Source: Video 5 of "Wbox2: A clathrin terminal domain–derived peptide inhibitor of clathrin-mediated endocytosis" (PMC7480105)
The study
The authors ask what the N-terminal domain of the clathrin heavy chain does in clathrin-mediated endocytosis. They overexpress fragments of clathrin, apply cell-permeant peptides or deplete partner proteins, then measure uptake and film clathrin-coated structures at the plasma membrane.

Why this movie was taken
It tests the effect of depleting SNX9, an endocytic accessory protein, on clathrin dynamics, for comparison with the other treatments. The cells are ARPE/HPV (ARPE19/HPV16, human retinal pigment epithelium line) stably expressing eGFP-tagged clathrin light chain a, filmed 5 days after the start of siRNA knockdown of SNX9. The single greyscale channel is eGFP-clathrin light chain; bright spots are clathrin-labelled structures. Imaging is live TIRF microscopy (60x objective, penetration depth about 80 nm), so only fluorescence at or very near the membrane against the coverslip is seen. One panel, no control cell alongside. 1 frame per second for 7.5 min (450 frames), played 50 times faster than real time. No clock or scale bar is visible in the two frames checked.

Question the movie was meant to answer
How do the clathrin-labelled spots behave over time, in number, brightness, movement and persistence, in a cell depleted of SNX9?

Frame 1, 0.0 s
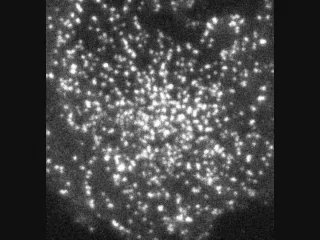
The ventral membrane of this retinal pigment epithelial cell is crowded with clathrin coats, the sites where it takes in receptors and their cargo. In such cells, AP2 binds PI(4,5)P2 and cargo and recruits clathrin triskelia, whose heavy-chain N-terminal domains dock onto adaptors and accessory proteins. The lattice grows and curves, dynamin cuts the neck, and auxilin and Hsc70 strip the released vesicle. A productive pit usually takes about half a minute to two minutes, while some coats abort sooner and flat plaques last longer. SNX9, a PX-BAR protein, binds clathrin, AP2 and dynamin and promotes actin assembly through N-WASP, so its depletion could slow late maturation or scission; related SNX18 may partly compensate.

Five days into knockdown, eGFP-clathrin light chain still marks hundreds of discrete spots, so coats can evidently still assemble, though residual SNX9 is not measured here. Their unequal brightness suggests differing clathrin content, and the largest are probably plaques or several unresolved pits. Coats are densest beneath the cell's centre and sparser outward, some in short rows that may follow adhesions or cytoskeleton. The faint haze is probably unassembled cytosolic clathrin. One frame cannot separate turning-over pits from stalled ones; persistence and replacement of individual spots will.

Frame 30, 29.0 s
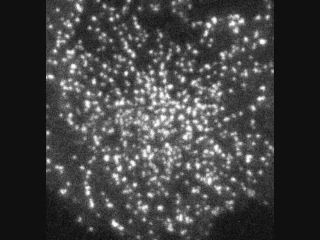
The cell holds nearly all its clathrin coats in place over these 29 seconds. About 87% of the spots present at the start can still be followed at the end, against about 69% in the study's control film, so coats turn over slowly here from the outset. One film of each cannot show that SNX9 loss is the reason.

The main change is beside the lower left of the crowded centre. An extended clathrin patch, roughly twice as wide as a single coat, fades within the first 15 seconds, while the smaller coats at that site stay about as bright as before. The patch was therefore probably not one lattice breaking up into those coats. Clathrin-bearing endosomal membrane leaving the thin TIRF field would explain it, though budding or disassembly of overlapping coats remains possible without a cargo or dynamin marker. Elsewhere coats gain clathrin, as in the short row just outside the dense centre, probably by triskelion recruitment.

The outer coats barely shift, as expected for coats anchored to the membrane. Persistence this short is not yet stalling, because normal productive pits often outlast 29 seconds.

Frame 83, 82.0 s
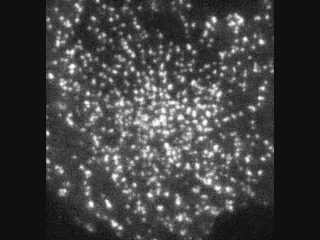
Most of this SNX9-depleted cell's coats stay put, while a minority gain or lose clathrin over tens of seconds. About 73% of the starting coats can still be followed at 82 seconds, roughly twice the share in the study's control film.

At the lower left of the crowded centre, clathrin signal spreads between neighbouring coats at about 44 seconds, stays bright for some 20 seconds and fades by about 75. The coats at this site keep their own signal throughout. Clathrin-bearing membrane passing close to the coverslip is therefore at least as likely as lattices growing and then shedding clathrin. A bright coat just below and beside the centre loses most of its signal by about 56 seconds, and a small isolated coat toward the left margin vanishes between about 72 and 82 seconds, as scission and uncoating would look, although disassembly is possible. A weaker coat near the lower margin strengthens late, perhaps a growing pit or plaque.

The row toward the right margin and the upper-right cluster, a ring of several spots, keep their places, as if several coats share one membrane patch. Eighty-two seconds is still within a normal pit lifetime, so no single coat here is shown to be stalled.

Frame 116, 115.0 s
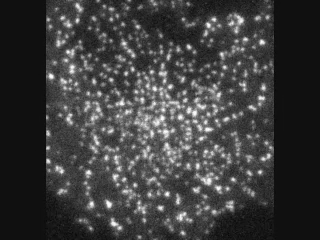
The cell changes its coats one by one rather than in a wave, and most of the changes are partial. Two-thirds of the starting coats can still be followed at 115 seconds, against about a quarter in the study's control film.

The brightest cluster in the crowded centre dims by only about a tenth between 93 and 112 seconds and then begins to recover. A bright coat just below it holds its signal until about 110 and then loses roughly a third, but its site stays occupied. Such dips fit clathrin exchange, a small change in depth or unsynchronised losses from overlapping coats better than a completed vesicle. A few coats elsewhere, as toward the left margin, do lose nearly all their signal.

Other sites gain clathrin: spots beside the coat-poor upper area become a short curved row, and a weak group strengthens at the lower-left margin.

The row toward the right margin and the upper-right ring still occupy their places near the upper end of the usual pit lifetime. These could be plaques, slow pits or hot spots that make successive pits; steady occupancy alone does not show that SNX9 loss stalls them.

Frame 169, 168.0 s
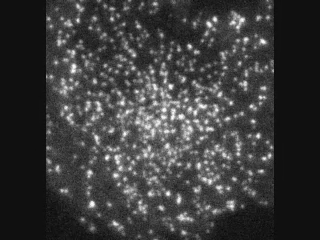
More than half of the cell's starting coats have now outlasted a usual productive pit. About 58% can still be followed at 168 seconds, against about 17% in the study's control film, and they have hardly moved. The upper-right cluster has held its place since the start, though its ring has loosened into an irregular group, and the row toward the right margin remains. Changing spots within a fixed cluster favour a plaque or hot spot with internal exchange over one frozen coat, though slow pits remain possible.

Where clathrin does leave, it leaves at different speeds. A small isolated coat near the left margin disappears within about five seconds, between 113 and 118, which fits scission and uncoating. The large isolated coat near the lower-left margin instead dims over about 50 seconds to a weaker remnant, probably by piecemeal disassembly or successive budding from a bigger lattice. The curved row beside the coat-poor upper area is largely gone by 133 seconds; such brief coats may be abortive or quickly completed pits. Coats strengthen on the right below the persistent row, so assembly continues. In the same cell line, SNX9 knockdown lengthened median pit lifetime by about half and cut the rate of new pits (PMC7192580), so slow maturation is a plausible cause of this long occupancy.

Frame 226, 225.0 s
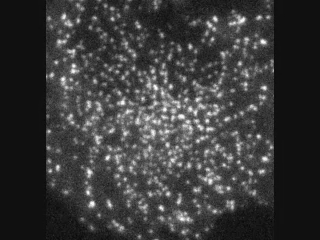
The cell keeps most of its coat sites well past a normal pit lifetime while a minority go through clear rounds of growth. Just over half of the starting coats can still be followed at 225 seconds, against about one in eight in the study's control film. This strengthens the case for plaques, slow pits or reused sites.

Near the lower-left margin, the coat that had dimmed to a remnant regains clathrin gradually over these 57 seconds at the same place, as expected if triskelia rejoin a surviving lattice or a new pit starts on the old site. Above the centre, on its left, a new coat appears at about 205 seconds and is bright by 225, a typical pace for a growing pit. A bright coat below and left of the crowded centre weakens after about 196 seconds without disappearing.

Larger assemblies are remodelled rather than lost. The ring at the lower right of the centre thins on its upper side, leaving a compact patch, and the lower-edge cluster and the upper-right cluster remain. Bleaching probably contributes to the general dimming but cannot explain local gains. Assembly therefore continues under SNX9 knockdown; a delay before scission is plausible but not shown by clathrin alone.

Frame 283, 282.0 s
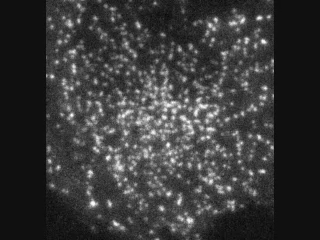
The cell still forms and removes single coats almost five minutes in, but against a background that mostly persists: about half of the starting coats can still be followed at 282 seconds, against about 7% in the study's control film. The coat that appeared above and left of the centre stays bright to about 245 seconds and is gone by about 260, a life of roughly a minute that suits an ordinary productive pit. A small coat near the lower-left margin also disappears within about ten seconds, near 270. If these were scissions, the cell can still complete some, with residual SNX9 or SNX18 perhaps helping.

Loss can also stop part-way. A bright isolated coat near the right margin loses about a third of its clathrin between 240 and 252 seconds, but a smaller coat remains in place, as if part of a larger lattice or one of two close pits had left.

At the lower left of the crowded centre, a bright clathrin patch spreads over several coats within about ten seconds of 245 and persists to 282. Its breadth, about twice that of a single coat, and the continued presence of the coats at the site favour clathrin-bearing membrane, perhaps an endosome, coming close to the coverslip, although simultaneous assembly of several pits is possible. The lower-edge cluster contracts to a compact bright spot with weaker neighbours, while the right-hand row and upper-right cluster persist.

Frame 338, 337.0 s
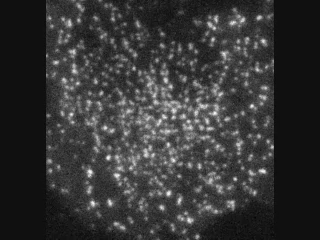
The broad clathrin patch at the lower left of the crowded centre leaves, and the coats beneath it remain, so it was probably not one large lattice being taken apart. It stays bright until about 288 seconds and fades over the next 10 to 20, while a similar broad patch brightens a short distance away from about 292. Clathrin-bearing membrane shifting along or toward the coverslip would explain both, though overlapping rounds of pit assembly cannot be excluded. Just below, a coat that had weakened earlier regains clathrin through 319 and is bright at 337, still in its original place.

Below the centre, an isolated coat dims by about a quarter around 300 seconds and recovers by 319 without moving. A partial dip of this kind fits triskelion exchange, loss of part of a lattice or a small change in depth, more than a vesicle leaving and a new pit replacing it. A hazy patch beside the lower-right margin brightens near 310 and soon weakens.

The upper-right cluster and the main coats of the right-hand row remain, some weaker than others. About 44% of the starting coats can still be followed at 337 seconds, against about 6% in the study's control film: local clathrin gain and loss continue here, but mostly on sites that stay occupied.

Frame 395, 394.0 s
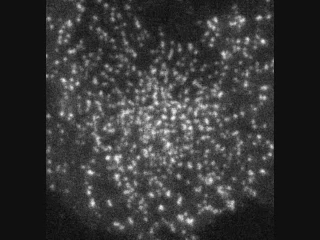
The cell again shows a sudden clathrin patch at the lower left of the crowded centre, over coats that persist. The signal rises steeply from about 343 to 349 seconds, peaks by about 351, stays high to about 366 and fades by 384, leaving the same separate coats as before. A rise within some six seconds over an area about twice the width of a single coat is fast for triskelia building one large lattice, so clathrin-bearing endosomal membrane moving into the TIRF field is the likelier source. Several pits assembling together remains possible. A second broad patch just above behaves similarly, fading by about 346 to 356 seconds, returning slightly displaced by 378 to 390 and weakening by 394.

Single coats give clearer evidence of turnover. A bright coat in the right-hand row holds until about 355 seconds and is lost over the next 20, while its immediate neighbour stays. That suits one pit budding and uncoating beside a longer-lived coat, or disassembly.

The upper-right cluster persists after six and a half minutes, and about 42% of the starting coats can still be followed, against about 5% in the study's control film. SNX9-depleted membrane here thus combines limited renewal with very long occupancy; cargo release remains untested.

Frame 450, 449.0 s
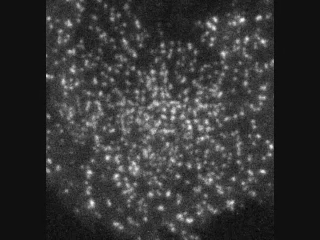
The cell ends the recording with much of its original coat pattern intact. About 40% of the starting coats can be followed without a break for the full seven and a half minutes, against about 4% in the study's control film, and most of the original sites are still occupied. The upper-right cluster, though rearranged, has held its site throughout. Such long occupancy suits plaques, slow or stalled pits, or reused sites.

At the lower left of the crowded centre, a broad clathrin patch peaks near 431 seconds and fades by 440; another appears on neighbouring coats within about five seconds and is bright by 449. Gains this fast and this wide are unlikely to be lattices growing and budding, and better fit clathrin-bearing endosomes or membrane moving in depth.

Just below the centre, a bright coat loses part of its signal between 403 and 412 seconds but stays in place, so it shows partial clathrin loss rather than a completed scission. The chain along the lower-right edge thins while its compact end spot remains.

The cell therefore still exchanges clathrin locally but replaces few of its coats. Depleting SNX9 together with SNX18 in COS-7 cells lengthened pit lifetimes and left pits with wide, open necks (PMC5481832), which makes delayed neck constriction a reasonable guess here. One cell, without a scission marker, cannot prove it.

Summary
Most clathrin coats on this SNX9-depleted cell's ventral membrane stay in place for minutes, while a minority grow, shrink or disappear one by one. In the usual pathway, AP2 recruits triskelia, the lattice curves, dynamin cuts the neck and auxilin with Hsc70 uncoats the vesicle; only clathrin near the coverslip is seen here. Of the several hundred coats present at 0 s, about 73% can be followed to 82 s, 58% to 168 s and 40% to the end. In the study's control film the shares are about 36%, 17% and 4%. Some coats still look like ordinary pits: one above and left of the centre lives from about 205 to 260 s, and one near the left margin vanishes between 113 and 118 s, as scission and uncoating would look. Others lose only part of their clathrin (240–252 s near the right margin, 403–412 s below the centre) and stay. Beside the crowded centre, broad patches brighten and fade over coats that persist, probably clathrin-bearing membrane rather than lattices built and dismantled. There is no cell-wide wave.

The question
Number: coats stay abundant and densest centrally, and the count is nearly constant from 0 to 449 s. Brightness: individual coats rise and fall, on a general decline of about 30% in signal that is probably mostly bleaching. Movement: most coats shift very little. Persistence: this is the striking feature. Most starting sites are occupied at the end, far more than in the control film, isolated coats included, so crowding does not explain it; abrupt disappearances of isolated coats are rare here and common in the control. This fits delayed maturation or scission and slower formation of new pits: in the same cell line, SNX9 knockdown lengthened median pit lifetime by 54% and cut the rate of pit formation by 64% (PMC7192580). It remains one cell per film, the control was adenovirus-infected rather than given control siRNA, and knockdown and cargo were not shown, so the movie alone cannot prove that SNX9 loss is the cause.

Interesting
1. The region below and left of the centre repeatedly shows broad clathrin patches (about 0, 44–72, 246–288, 348–375 and 426–434 s), some rising within about six seconds, while the coats there persist. I am fairly sure of the recurrence and the persistence, less of the cause; endosomes or other clathrin-bearing membrane near the coverslip is my guess, a pit-forming hot spot the alternative. Test with AP2, which marks plasma-membrane coats but not endosomes, dynamin2, and TIRF plus epifluorescence.

2. Coats line up in a row from the centre's right side toward the margin, clear by 29 s and still recognisable at 449 s, although one bright member is lost between 355 and 375 s. Adhesions or cytoskeleton may guide assembly or hold plaques. The alignment is clear; the link is a guess. Test with paxillin or integrin β5, actin and microtubule markers, then acute disruption.

3. The coat-poor upper area loses most of the coats along its outer border, chiefly between about 168 and 394 s. The membrane may be retracting or lifting, or assembly may be locally suppressed. I am fairly sure of the loss, unsure of the cause. Test with a membrane dye and interference reflection imaging.

